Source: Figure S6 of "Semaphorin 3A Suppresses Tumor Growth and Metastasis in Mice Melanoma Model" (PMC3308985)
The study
The authors make the mouse melanoma line B16F10 overexpress semaphorin 3A (Sema 3A), a secreted protein first known as an axon guidance molecule, and test what this does to the cells in culture and in mice. The cells filmed here are clone 2, a hygromycin-selected stable clone transfected with human Sema 3A cDNA and chosen because it expressed the most Sema 3A of three clones.

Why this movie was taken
It is one of three wound-assay movies; the other two show control B16F10 cells and control cells given conditioned medium from clone 2. A confluent monolayer was wounded and followed on a Nikon time-lapse microscope, one image every 10 min for up to 18 h. It is a single greyscale panel with no fluorescent marker described; the cell-free wound runs across the frame between two cell sheets. No clock or scale bar is visible in the frames supplied, and the scale is not stated.

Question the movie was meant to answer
How do melanoma cells overexpressing Sema 3A move in relation to a wound over 18 h, and how much does the gap change?

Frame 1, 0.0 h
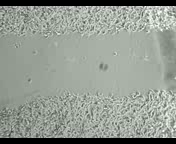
Two confluent sheets of B16F10 melanoma cells face each other across a freshly cleared strip. Wounding normally frees the border cells from contact on one side, so they polarise, push Rac- and actin-driven lamellipodia onto the bare surface, grip it through integrins and pull forward, with cells behind following. B16F10 cells are generally motile and loosely attached to one another, so single cells can also break away. Division can help fill a gap over 18 h, as these cells typically divide in well under a day.

Clone 2 adds a secreted signal that its own cells can receive. In neurons, Sema 3A binds neuropilin-1 with plexin-A, which weakens integrin adhesion and collapses the actin-rich growth cone. The experiment asks whether a similar signal changes how the melanoma cells advance; whether they carry these receptors cannot be seen here.

At this moment the cells have not visibly begun to invade. Both sheets are densely packed up to ragged margins, where some cells project slightly, and no broad lamellipodia can be resolved. The few small bodies in the gap are probably cells or fragments left by wounding. The gap is already uneven, widest where one margin curves back, so closure must be judged against each edge's own starting line.

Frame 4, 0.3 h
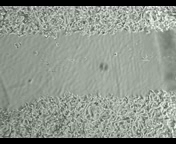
The border cells have not yet turned the loss of neighbours into net migration: both sheets keep essentially their starting outlines, and the gap is not measurably narrower. In other wound assays, cells at a fresh edge often need tens of minutes or longer to respread, build new integrin adhesions and polarise. A pause this short therefore fits an ordinary lag and cannot yet be credited to Sema 3A.

Within the sheets, the cells mostly hold their places. Along one margin a small looped projection is less prominent, and on the opposite margin a cell seems to reach slightly farther out. Both differences appear at the start and then persist without growing, so they may be local shape adjustments, or only the clearer detail after the blurred first frame. That clarity also reveals fine lines across the gap, probably marks on the bare substrate rather than lamellipodia. The small bodies there stay put, so none is crawling.

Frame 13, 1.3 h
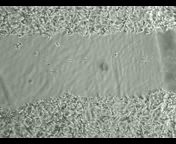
The cells are now remodelling within their sheets more than moving into the wound: both margins lie close to their starting lines and the gap stays within about 2% of its starting width after more than an hour. The clearest change is in the lower sheet, near the shaded end of the wound, where cells gradually draw into a more compact, rounded mound with a smoother outer border, probably by pulling on neighbours to which they stay attached. A bright band behind the mound lies close to where a bright line fixed on the dish runs into the sheet, so it may come from the lighting there and is not evidence of tension.

On the upper margin, a small projecting group has shifted and become more compact without leading neighbours forward. One small body near it changes shape while staying put, so it may be a living, attached cell. A lag is still a reasonable explanation, as is weakened adhesion or protrusion under Sema 3A. The control sheets have barely advanced by this time either, so this interval cannot separate them.

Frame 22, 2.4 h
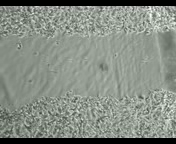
The border cells are still rearranging without gaining ground. More than two hours after wounding, both sheets lie near their starting lines and the gap is still within about 2% of its starting width. In the lower sheet, the mound keeps its rounded outer border. The bright band behind it looks more broken but stays in the same place and dims only slightly, so it cannot show whether tension there has changed. The finer, more even texture across both sheets may reflect cell flattening, a focus change, or both.

Farther along the lower margin, a small projecting group loosens into a thinner tuft without leading followers. In the gap, the cluster nearest the upper sheet becomes more compact and elongated while barely moving, and its smaller neighbour shrinks. The first may be a live cell changing shape; the second could be rounding up or dying.

Shape change without net advance probably means protrusions are not being stabilised by adhesion, or that polarisation is slow. Sema 3A could cause either, but this movie alone cannot show that.

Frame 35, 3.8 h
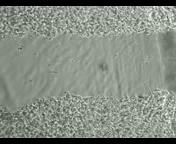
The lower sheet reshapes again locally, while neither sheet makes a clear advance. In the mound near the shaded end, cells on the far flank pull inward from about 2.8 h, and the border that had sloped smoothly outward now dips beside a narrower, steeper cap. Attached cells may be pulling together here, probably through actomyosin, or piling up. The bright band behind the mound grows brighter in its fixed position, which thicker cells over a bright part of the dish or a focus change would also produce, so it does not decide between them.

Farther along, the thin tuft draws back into a low, compact bulge, so that protrusion was not maintained either. The cluster in the gap keeps changing shape and shifts only slightly, which fits a weakly attached cell or a dying one.

Nearly four hours is becoming long for a simple lag: the control sheets have by now narrowed their gap by about a tenth. Poorly stabilised adhesion is therefore a stronger possibility, and a Sema 3A effect becomes plausible, though a slow clone would look the same.

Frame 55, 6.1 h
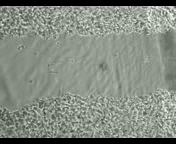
The border cells still change shape without carrying the sheets forward: six hours after wounding, both margins lie near their starting lines and the gap is within about 3% of its starting width. In the lower sheet's mound, the cap becomes narrower as its inner flank draws back. This probably reflects continued pulling or neighbour exchange among attached cells. The bright band behind it persists in the same place, so it gives no sign that tension has been released.

Farther along, the low bulge briefly becomes more pointed at about 4.6 h, then settles into a broader, smoother front. Local protrusion therefore occurs but does not recruit sustained advance. The gap cluster near the upper sheet elongates at 4.6–5.0 h and becomes compact again by 5.3 h, almost in place; this reversibility favours a living, poorly migrating cell over a dying one.

A simple lag of ordinary length is now less convincing, since the control sheets have closed about a quarter of their gap by this time. Unstable adhesion, poor polarity or delayed activation of these cells fits better. Sema 3A could cause any of them, but so could a difference between clones.

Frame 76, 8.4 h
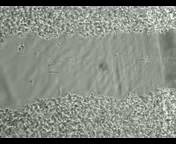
The lower sheet now makes its clearest local outward movements, but they still do not add up to an advancing front. Midway between the low bulge and the mound, a few border cells begin to project at about 7.6 h and form a small peak by 8.4 h. Over the same period, cells fill the dip on the mound's far flank, so its narrow cap becomes a broader, flatter front. This probably combines renewed spreading with release of the earlier inward pull; division could also contribute, but no dividing cell can be resolved.

On the upper margin, one projecting lobe smooths and draws in its loose tip, while cells at the end away from the shading edge slightly outward. The cluster in the gap changes shape again without travelling.

More than eight hours in, border cells can evidently still protrude, so complete loss of motility is unlikely. Weak persistence or poor coordination fits better. The gap as a whole is scarcely narrower, whereas the control gap has by now lost about half its width, so clone 2 cells are clearly slower to close.

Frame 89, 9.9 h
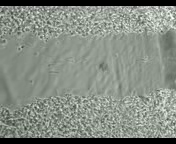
The border cells give back part of the small advance they had just made, so spreading is again followed by withdrawal. In the lower sheet, the mound's far flank slopes inward from about 9.2 h, turning its broad front back into a rounded cap. The small peak beside it shrinks to a faint tuft and the low bulge flattens.

The upper sheet's central lobes also draw back, one leaving a narrower tip with distinct rounded cells. At the end away from the shading, a rounded cell or small group now stands out from the edge, suggesting loosened contacts. The gap cluster stretches into two connected bodies but hardly travels.

Inside both sheets, the cell pattern changes faster from one image to the next than it did up to about 8 h. The cells are therefore probably changing shape or position more readily well behind the border, although focus could add to this.

Motility machinery is evidently active, but new protrusions probably fail to form lasting adhesions. Receptor-driven weakening of integrin attachment could explain this, though contractile recoil is an alternative. After nearly ten hours, there is still no sustained closure.

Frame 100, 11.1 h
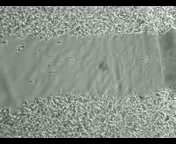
Both sheets now begin a slow net advance, the first since wounding. After holding almost still until about 10 h, the gap is about 5% narrower than at the start by 11.1 h, with the largest gain away from the shading. Cell patterns inside the sheets also turn over faster than before. This suggests that cells well behind the border have become more mobile and are not simply being dragged by a few leaders.

At the border, protrusion is still unsteady. Between the low bulge and the mound in the lower sheet, the faint tuft builds gradually into a pointed peak by 11.1 h, at about the place where cells projected and withdrew earlier. The mound beside it reshapes without advancing.

On the upper margin, the lobe with distinct rounded cells regains a smoother, broader front from about 10.6 h, probably through respreading, though a focus change may contribute. In the gap, the two connected bodies become a more compact, looped cluster almost in place, and a faint body near the upper sheet grows more distinct without clearly travelling. Sema 3A-weakened adhesion remains plausible as a brake, but it is evidently not a complete one.

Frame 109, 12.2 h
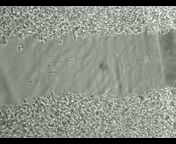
The sheets keep creeping into the wound while individual protrusions come and go. By 12.2 h the gap is about 8% narrower than at the start, and about 11% narrower at the end away from the shading, where cells on both margins have moved out. There, lower-sheet cells fill a notch in their margin and slender projections appear farther along. Opposite, the upper sheet's central lobe reaches outward. Gains on opposite margins, with faster rearrangement inside both sheets, fit a general mobilisation of the cells rather than one leading group. Division could add cells.

In the lower sheet, the pointed peak beside the mound is clearest at about 11.2 h, then shrinks to a faint tuft by about 12 h. This second rise and retreat at one site supports poorly stabilised protrusion there; contractile recoil could also explain it. The mound beside it takes on a smoother, rounded front as its coarse texture becomes finer, probably through cell flattening or neighbour exchange, though focus may contribute.

The gap cluster contracts by 11.7 h and extends again by 12.2 h almost in place, as expected of a living but poorly migrating cell or group.

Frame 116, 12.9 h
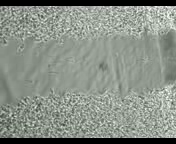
Both sheets now advance at a steadier pace: the gap is about 11% narrower than at the start by 12.9 h, and narrower along its whole length, most of all away from the shading. In the lower sheet, cells on the mound's far flank move outward between about 12.4 and 12.6 h and hold that position to 12.9 h, so its rounded cap becomes a front rising toward the shaded end. The same flank spread and partly withdrew around 8–9 h, so this is probably renewed protrusion as inward tension relaxes. Its quick onset coincides with a change in cell texture, so focus may exaggerate it.

The upper sheet answers with a slight outward bulge near the shading from about 12.8 h, and its central lobe comes closer to the small body beside it. The gap cluster stretches toward that sheet by 12.9 h but barely travels, so the sheet is closing the distance more than the cluster is.

The border is still ragged, and less than half an hour of holding cannot show that adhesions at the mound have matured. Net gain on both sides nevertheless means that some protrusions are now kept and followed.

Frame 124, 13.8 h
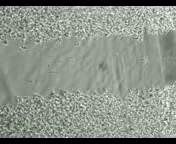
The border cells now hold their outward spreading, and both sheets keep moving in: the gap is about 15% narrower than at the start by 13.8 h, with every part of the wound contributing. In the lower sheet, cells on the mound's far flank have kept their position for over an hour since about 12.6 h. From about 13.4 h they also fill much of the dip beside the cap, leaving a flatter, broader border by 13.8 h. The similar gain around 8 h began to reverse within an hour, so adhesions here are probably lasting longer, although neighbour exchange or division could also fill the dip.

On the upper margin, the bulge near the shading sharpens into a small projection by about 13.3 h and persists, without visibly drawing followers yet. Nearer the middle, a rounded body becomes distinct just off the edge, probably a loosely attached cell. The gap cluster appears joined to the upper sheet by a thin strand around 13.4 h, then flattens almost in place.

Persistence, which the early protrusions lacked, is therefore improving. The advance is uneven and ragged, but it is shared by the two sheets.

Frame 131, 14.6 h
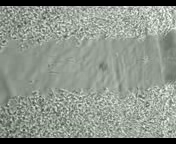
Both sheets keep advancing, now at several places at once, and mostly keep what they gain. The gap is about a fifth narrower than at the start by 14.6 h, and about a quarter narrower away from the shading, where both margins have moved in and a small new tuft forms on the lower one. On the upper margin, cells near the shading fill in beside the small projection, so by 14.6 h it has largely merged into a flatter border. Neighbours are catching up with it, which is how a local protrusion becomes a front.

Nearer the middle, the rounded body off the edge appears linked to the sheet by about 14.5 h and then borders it closely. The sheet probably spread to meet it and re-formed contact. The nearby gap cluster also becomes compact and lies closer to the advancing cells.

The mound's flank has held for about two hours, which supports longer-lasting adhesions there, although division could contribute to any of these gains. Slow, ragged but collective spreading now fits better than failure to persist.

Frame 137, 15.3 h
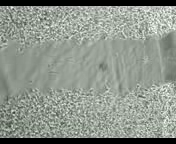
The sheets continue to close in, and the gap is nearly a quarter narrower than at the start by 15.3 h. The advance is uneven: about 30% of the width is gone away from the shading and about 20% midway along the wound. Near the shading, upper-sheet cells fill the remaining step in their border by about 14.8 h and hold it to 15.3 h. This supports neighbours catching up with the earlier projection, probably by spreading and forming lasting adhesions, though division could contribute.

Away from the shading, the gap cluster stretches into a narrow column that now appears joined to the upper sheet, while lower-sheet cells creep outward.

On the lower sheet's mound, a small looped tuft extends at about 14.8 h, shortens, then extends again by 15.3 h, and a small peak sharpens farther along. Protrusion there still fluctuates, even though the flank behind has held for well over two hours. Stable and unstable edges therefore coexist, which argues against a uniform loss of adhesion.

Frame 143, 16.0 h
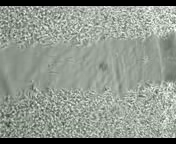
The border cells consolidate their gains again, and the gap is about a quarter narrower than at the start by 16.0 h. The upper sheet now absorbs the narrow column at the end away from the shading. Neighbours advance alongside the column from about 15.5 h while its tip shortens, leaving a nearly even margin by 16.0 h. The attached cells were probably drawn back toward the sheet as others spread up to them, re-forming contacts, though division could add cells.

Opposite, lower-sheet cells creep outward, and a thin projection has just appeared beside a small body that had lain off the edge. It may be a cell making contact, but one moment cannot show that it will last.

On the mound, the looped tuft broadens from about 15.6 h as cells fill in around it, so this protrusion has gained neighbours for the moment. Finer cell texture suggests that focus contributes. Adhesion and follower recruitment therefore work along the wound, fastest away from the shading, where a third of the gap has gone, and slower midway along, where about a fifth has.

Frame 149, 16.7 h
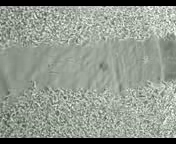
The border cells lose part of the mound's recent gain, while the sheets as a whole still creep inward and the gap is about 28% narrower than at the start by 16.7 h. The filled-in inner side of the looped tuft draws back at about 16.2–16.3 h and stays back, leaving a sharper pair of small projections on the cap by 16.7 h. Cells gathered around this tuft had therefore not yet fixed it as part of the border. Probably its newest adhesions gave way under contractile pull, while older contacts on the far flank still hold.

Away from the shading, the thin projection on the lower sheet persists and thickens into a short column joined to the margin, which supports real contact with the small body. Nearer that end, a small dark body stands off the edge and the border behind it looks smoother, perhaps from flattening or loosened contacts. The upper sheet keeps its even margin. Adhesion thus remains uneven even at nearly seventeen hours, but gains outweigh losses.

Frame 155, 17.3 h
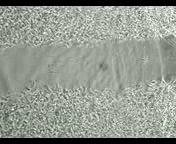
The lower sheet regains the ground it had just lost and adds to it, so the gap is nearly a third narrower than at the start by 17.3 h. In the mound, cells fill the dip between the two small projections from about 16.9 h. By 17.2–17.3 h they also extend along its inner side, leaving a more continuous slope. The earlier withdrawal was therefore reversible, probably through renewed protrusion and reattachment. Sharp bright lines cross the mound beside a bright line fixed on the dish, so optical effects exaggerate some detail there.

Away from the shading, the short column on the lower sheet curves and broadens by 17.2 h as cells appear beside it, and a new slender tuft rises farther along. The dark body near that end is lost from view by 16.9 h, by detachment, contact with the sheet or defocus. The upper sheet gains little over this interval.

These cells remain motile and both borders have moved in along the whole wound since about 10 h. The pace is slow, about 4–5% of the starting width per hour since 12 h, which fits advance that is braked rather than blocked.

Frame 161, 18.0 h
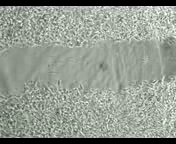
The border cells end the recording still advancing but without closing the wound. Away from the shading, lower-sheet cells gather around the curved column from about 17.6 h and fill its hollow by 17.9 h, making a broad, steep-sided projection that holds to 18.0 h. The slender tuft farther along also persists. Here contacts and followers probably reinforce a protrusion, although division could add cells and finer texture suggests that focus contributes. Near the shading, lower-sheet cells creep outward from about 17.7 h, while the upper sheet's central lobe gains a smoother border with little advance.

Over 18 h, these Sema 3A-overexpressing cells held their lines for about 10 h, then closed roughly 35% of the gap, along its whole length and from both sides. Motility and collective advance are therefore present but late and slow. The control cells start within about 2–3 h and close their gap by about 13 h. Control cells in medium from clone 2 behave like clone 2, which argues against an oddity of this clone and for a secreted brake. Weakened integrin adhesion through neuropilin–plexin signalling could be that brake, but nothing here reports receptors or adhesions.

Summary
B16F10 cells overexpressing Sema 3A border the wound as two dense sheets. Advance normally requires cells to protrude, grip the substrate and bring followers. Secreted Sema 3A could weaken that grip by an autocrine route: in other cells, plexin activation inactivates R-Ras and then beta1 integrin (PMC6387194). For about 10 h the margins changed shape, and some cells protruded and withdrew, while the gap stayed within about 3% of its starting width. Both sheets then began to move in. The gap was about 5% narrower at 11 h, 8% at 12.2 h, 24% at 15.3 h and 35% at 18 h, with a steady loss of 4–5% of the starting width per hour after 12 h. Marks on the bare substrate stayed almost fixed, so this is real sheet movement. It was late, ragged and collective. Division may contribute, since B16F10 cells double in about 17 h in culture (PMC3750233), but none can be resolved here.

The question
Clone 2 cells move into the wound as cohesive, uneven sheets after a long delay, and do not close it. The gap loses about 35% of its width over 18 h, from roughly 27% in the slowest part midway along to 42% at the end away from the shading. The control movie differs strongly: its gap is about a quarter narrower at 6 h, half at 8 h and closed by about 13 h. Control cells given clone 2 medium resemble clone 2, with almost no narrowing for 6 h, 15% at 12 h and about 37% at 18 h. Clone 2 is therefore slower than control, and something in its medium is enough to slow control cells. That this is Sema 3A fits but is not shown, since the medium contains other products and each condition is one field. The control gap also started somewhat narrower, but its edges still approached more than twice as fast, if the magnification is the same. There is no scale bar for absolute speed, and single cells cannot be tracked.

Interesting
1. Closure is mainly delayed and slowed, not abolished. The clone 2 and conditioned-medium sheets both wait for hours and then advance, whereas the control starts within about 2–3 h. Cells may desensitise, use up the factor, mature their adhesions or be pushed by crowding. I am confident of the timing, not the cause. Weaker adhesion is only one option: in breast carcinoma cells Sema 3A slowed scratch closure on dense collagen but sped it on sparse collagen (PMC5274681). Test with Sema 3A-depleted medium or blocked neuropilin-1, a division blocker, and measurements of Sema 3A and surface neuropilin-1 over time.

2. Cells inside the sheets become restless before the edges advance. From about 8 h the pattern of cells behind the borders changes faster between images, and by 12 h far faster than in the first 8 h. The conditioned-medium movie shows a similar rise, while the control interior stays steady. Loosened cell contacts or general mobilisation could explain this. I am fairly sure of the change, less of its meaning, since focus affects texture. Test with labelled nuclei, cadherin and actin.

3. No cells clearly migrate alone across the gap, and the cluster near the upper sheet changes shape for hours almost in place until the sheet reaches it. Advance may depend on neighbours, or isolated cells may be damaged. I am fairly sure of the poor travel, unsure of viability. Test with a viability dye and tracking of sparse clone 2 and control cells.

